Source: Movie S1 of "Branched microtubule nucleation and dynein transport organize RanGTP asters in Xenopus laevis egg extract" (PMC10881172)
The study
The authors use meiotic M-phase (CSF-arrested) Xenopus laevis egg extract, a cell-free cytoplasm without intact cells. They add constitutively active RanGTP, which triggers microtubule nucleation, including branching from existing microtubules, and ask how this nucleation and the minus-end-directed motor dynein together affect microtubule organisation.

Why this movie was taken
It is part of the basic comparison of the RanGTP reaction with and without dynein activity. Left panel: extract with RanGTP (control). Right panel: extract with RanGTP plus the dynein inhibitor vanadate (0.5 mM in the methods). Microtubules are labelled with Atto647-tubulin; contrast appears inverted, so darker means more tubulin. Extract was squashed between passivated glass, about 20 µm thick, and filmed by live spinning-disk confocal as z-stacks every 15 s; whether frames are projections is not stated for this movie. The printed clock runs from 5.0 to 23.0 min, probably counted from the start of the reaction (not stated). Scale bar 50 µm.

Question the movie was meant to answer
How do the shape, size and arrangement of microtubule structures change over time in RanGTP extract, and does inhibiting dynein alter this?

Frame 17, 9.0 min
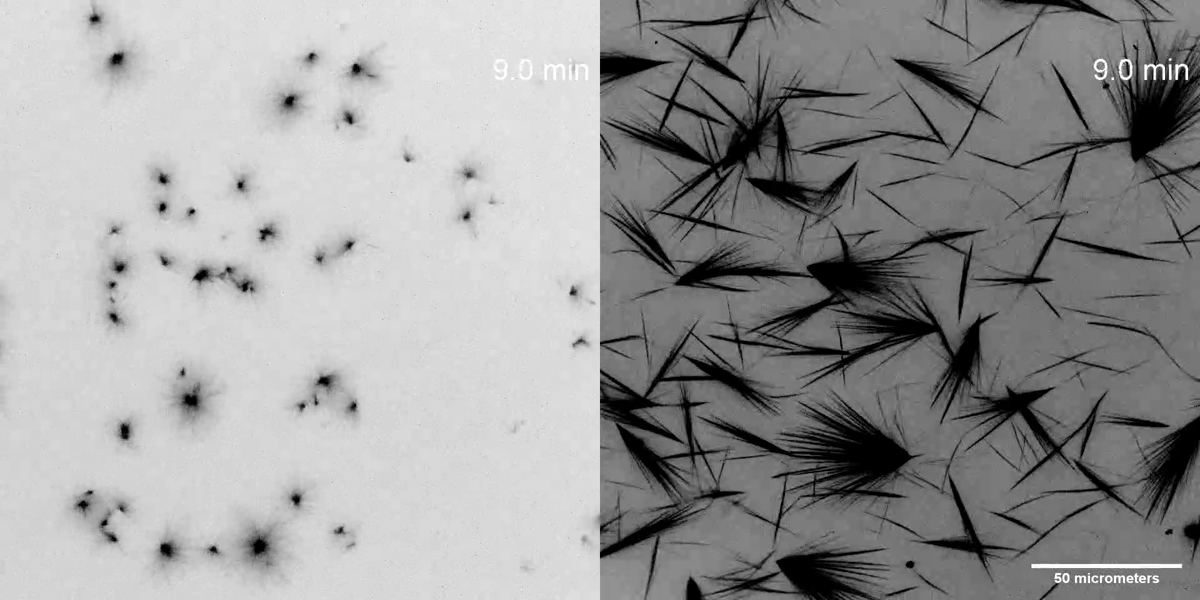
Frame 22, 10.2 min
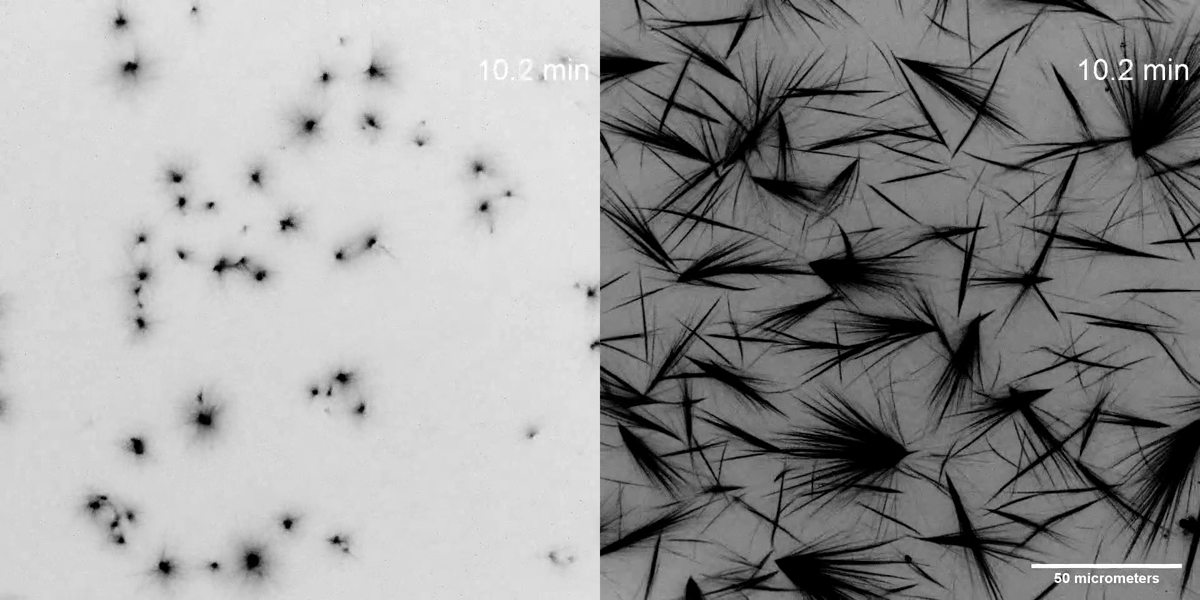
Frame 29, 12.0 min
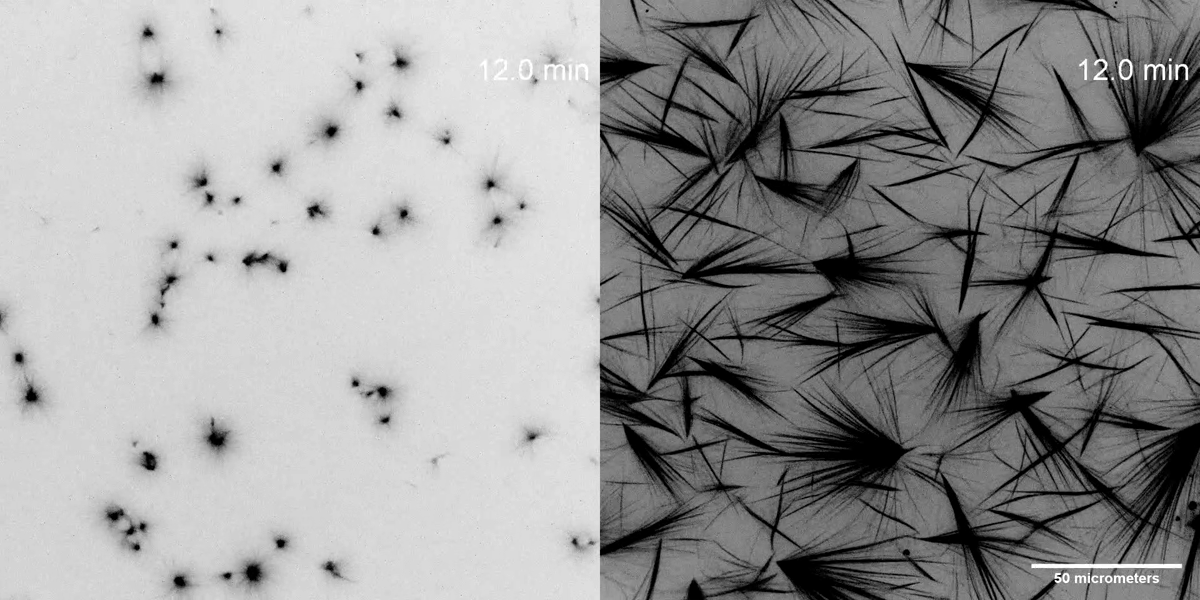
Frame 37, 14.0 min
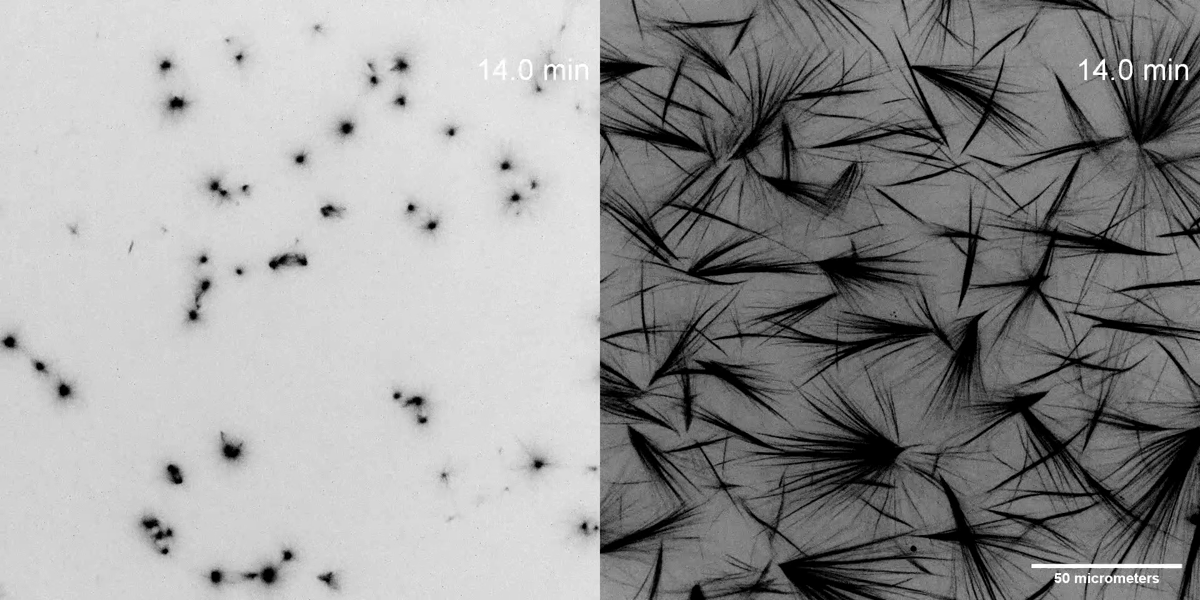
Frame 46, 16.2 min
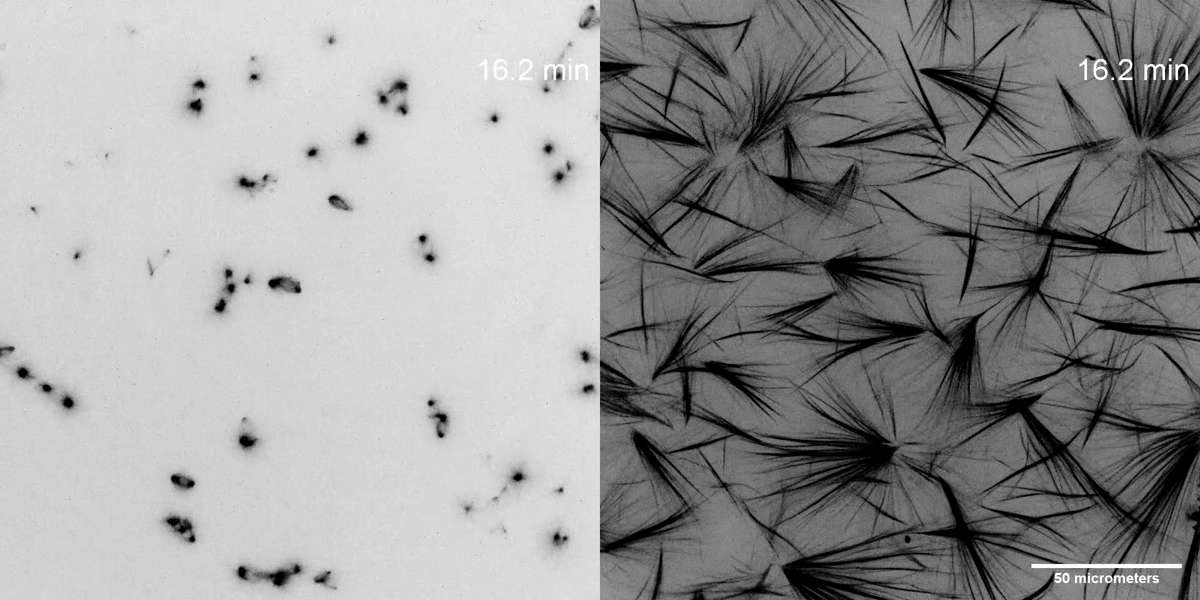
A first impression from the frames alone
Apices appear to open where rays face in opposite directions, while one-sided fans keep dark tips. The upper-left array forms where several bundles meet tip to tip. The upper-right fan has rays beyond its tip from about 9 min, and the lower fan has thin rays on the far side of its tip before it loosens. The top-centre fan and the bottom fan remain largely one-sided, and their tapered tips look dense to the end. Facing minus ends could be a condition for opening, for example through plus-end-directed sliding on antiparallel overlaps or through crowding. The examples are few, and array size and age are confounded with geometry.

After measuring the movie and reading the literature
Most dynein-blocked fans lose tips, facing or not
In this one field of frog egg extract with the motor dynein blocked, 16 of 21 trackable microtubule fan or bundle tips slowly receded, including nearly isolated ones, so fans need not face each other for their pointed ends to be lost.

The first reader saw pale centres where fans face one another and dark tips in one-sided fans, and suggested facing minus ends as a condition for opening. The voids are real: from about 12 min the upper-left, upper-right and lower arrays each open, and opposing rays are present beforehand. The contrast with one-sided fans mostly fails. Their tips look dark because the eye follows a moving tip. The top-centre fan, with almost nothing facing it, recedes 14.2 um; the lower 'opening' fan recedes 11.5 um. The bottom fan recedes 6.7 um and becomes blunt and split.

The loss is common but not universal. In a first set 11 of 11 fans recede, median about 1 um/min. Of 13 further sites 5 recede, 5 do not clearly do so and 3 could not be tracked: 16 of 21 trackable in all. The exceptions include crossings with rays on several sides that stay dark, so facing looks neither necessary nor sufficient. In the 11, opposing signal predicts neither rate, onset, fading nor retreat (smallest p 0.40). What survives is that the three named arrays fade somewhat more than the two named one-sided fans (0.37 to 0.62 against 0.66). With 11 fans in one field, a weak effect of geometry or size remains possible, and clipping hides early paling.

Sliding should carry texture with the tip. Just ahead of the edge it moves -0.17 to 0.33 um/min in 11 of 11 fans, where an inserted 1 um/min is recovered in 11 of 11. Four far edges stay fixed. Against this, six far edges advance and the edge-based control read low, so some growth or translation is possible. The authors' speckles in feathers are nearly still.

I infer net loss near the apex without replacement. The cause is untested: short-lived microtubules without dynein to return minus ends, minus-end depolymerisation, severing and sample decline all fit. Against a simple dynein account, preassembled poles survive 5 min of inhibition, some fixed feathers keep dark vertices at 25 min, and the authors' dynein-free simulation keeps its apex.

The source reports static low vertex density and growing feathers, not moving tips. Searches found no account of this time course, but reliance of poles on dynein is well known. The useful next step is speckle imaging at 12 to 23 min in several fields with a second dynein inhibitor, with and without kinesin-5 inhibition.

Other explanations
1. Sliding on antiparallel overlaps (first reader). For: upper-left array retreats most, internal motion up to 0.33 um/min at 17 to 37 um, its far edge advances. Against: D retreats 14.2 um with almost no opposing signal; no correlation; near-tip texture in that array 0.00; crossings N and O stay dark; 0.5 mM vanadate is a nonspecific ATPase inhibitor. As general cause 0.05; contributing in the upper-left array 0.15.
2. Whole-fan translation by growth or flow. For: far edges advance in 6 of 11. Against: slow near-tip texture in 11 of 11; fixed far edges in 4. 0.15.
3. Crowding at shared tips. Against: sparse D retreats. 0.05.
4. Bleaching or clipping alone. Fading (39 to 23) and clipping (9.6%) are real; edges move in different directions and at different speeds. 0.05.
5. Size or age as modulator: rho 0.48, p 0.13, n=11, unresolved. 0.35, not exclusive of the others.
6. Tips leaving focus: projection status unstated; not excluded. 0.05.
7. General late-reaction decline (energy, squash, bleaching damage) attacking ends. Fits falling mass; not tested by any control here, since the dynein-active panel forms different structures. 0.3, overlaps with local loss.

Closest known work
Nearest opened: PMC10881172 (source). Same movie: static low vertex density, still speckles. Left as new: the tips recede over time (16 of 21 here) at about 1 um/min, without needing facing fans.
PMC6519983 (opened, passages): vanadate-treated branched networks; branching biased to minus-end regions. Early assembly; no late loss of origin in passages read.
PMC10284841 (opened, passages): branched networks under vanadate, mass plateau about 10 min; warns that vanadate is nonspecific. No tip retreat in passages read.
PMC5814149 (opened, passages): Eg5-inhibited monopoles; about 20 s lifetimes, stable minus ends, nucleation highest near the centre. Different motor condition; no void in passages read.
PMC8963883 (abstract only): dynein loss splays C. elegans oocyte spindle poles. Similar in kind.
PMC10450741 (abstract only): KIF2A minus-end depolymerase; a possible cause, untested here.

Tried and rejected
Opposing signal as predictor: no relation in 11 or in a first pass of 15 axes (rho 0.21, p 0.46). A_l, M, P, S were left out of the 11 (duplicate array or poor fits) and re-measured in a check, where all four recede, with r2 0.74 to 0.93 and jumps in M and S. My earlier wording, that all fans retreat, was rejected: O_top, N_up, Q, Rband and N_right do not clearly do so; T, bar and vert failed tracking. Edge correlation as a positive control only partly worked (0.07 to 0.96); synthetic 1 um/min controls recovered 1.00 in 5 of 5 and 11 of 11, though lower-fan windows are few (9 to 42). S3 tip-row test is weak: apex lies at the crop edge, clip short, age unknown.

